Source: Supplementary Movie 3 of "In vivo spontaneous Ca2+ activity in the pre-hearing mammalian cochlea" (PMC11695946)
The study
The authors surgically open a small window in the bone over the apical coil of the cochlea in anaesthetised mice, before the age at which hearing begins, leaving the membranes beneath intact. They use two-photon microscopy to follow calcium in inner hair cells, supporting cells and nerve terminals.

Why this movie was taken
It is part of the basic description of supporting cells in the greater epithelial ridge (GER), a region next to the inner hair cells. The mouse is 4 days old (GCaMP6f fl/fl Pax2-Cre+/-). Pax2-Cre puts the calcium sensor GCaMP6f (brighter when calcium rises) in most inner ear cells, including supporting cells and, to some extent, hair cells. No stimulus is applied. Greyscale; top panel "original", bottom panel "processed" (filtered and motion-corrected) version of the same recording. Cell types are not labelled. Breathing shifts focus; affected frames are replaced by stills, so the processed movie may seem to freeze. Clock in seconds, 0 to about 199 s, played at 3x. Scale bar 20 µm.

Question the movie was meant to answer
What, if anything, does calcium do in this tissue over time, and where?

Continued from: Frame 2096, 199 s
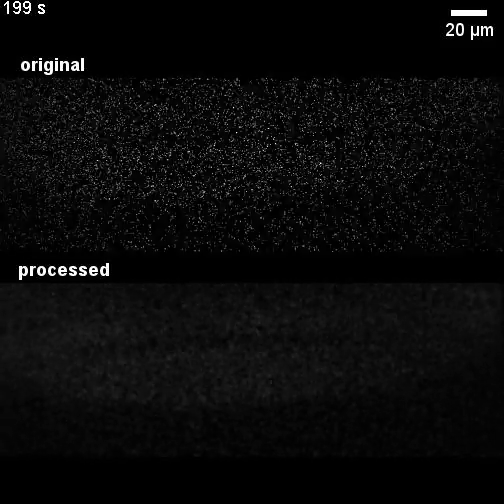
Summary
Supporting cells of the greater epithelial ridge fire spontaneous calcium events on postnatal day 4. In explants, such cells release ATP, which drives IP3-dependent calcium release in themselves and their neighbours [PMC7015667]; the same mechanism is likely here but was not tested. GCaMP6f reported about fourteen local events in 199 s. A small group beside the hair cells fired at 8 s with no ridge phase; a wave at 13–16 s grew to about 34 µm and reached stalks that probably belong to inner phalangeal cells. Part of its area fired again at 18 s, and small patches followed at 27 and 32 s. The largest wave, at 41–48 s, reached about 50 µm, while lateral rows lit over about 150 µm. After some 75 s of silence, two neighbouring cells rose in turn at 123–126 s and the second set off a wave that stopped medial to the inner hair cell row, while cells along that row lit separately. Single stalks fired at 135, 147 and 171 s, and ridge or small local events at 161, 169.5, 175 and 179 s. Every active site returned to baseline, and the tissue was at rest at 199 s.

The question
Calcium is not steady: it rises without stimulus in discrete, seconds-long events at changing sites, in single cells, small groups or waves tens of micrometres across. Most lie in the ridge, several extend to cells along the inner hair cell row, and a few involve only cells in that row. The movie answers "what" and "when" clearly: the frames at 45 and 127 s show activity, and those at 0, 18 and 199 s show rest. It answers "where" only partly. A single file of dark profiles about 8–9 µm apart marks the probable inner hair cells, but cell types are unlabelled. It does not establish the trigger or any hair cell response. One recording with breath-held stills cannot give a reliable event rate, and another excerpt of the same recording carries a clock running about 6% longer, so absolute times share that uncertainty.

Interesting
1. Lateral rows lit far beyond the ridge patch at 43 s (about 150 versus 50 µm) and faded before its core. Their units lay closer to the inner hair cell profiles than to the gaps where stalks stand, so potassium may have depolarised hair cells at a distance; ATP reaching phalangeal cells is the alternative. I am confident of the extent, but not of the cell identity. GCaMP restricted to hair cells or phalangeal cells, with and without TMEM16A, would separate these.

2. At 123–127 s one cell fired and faded, its neighbour fired as it did so, and about 1.3 s later the ridge around the second fired in under a second. This suggests a recruitment threshold. Other cells, including single stalks in the hair cell row, fired without recruiting anyone. Confidence is moderate, as a held still blurs onset. Faster imaging with graded IP3 uncaging, P2Y1 block or connexin deletion could test it.

3. Six events began in the first 42 s, none between about 48 and 123 s, and eight after that. Since one site refired within about 5 s, simple refractoriness does not explain the silence. Excitability may drift across the tissue, or this may be chance; confidence is low. Recordings of an hour or more, compared with a random-rate model while anaesthetic depth is monitored, would help decide.

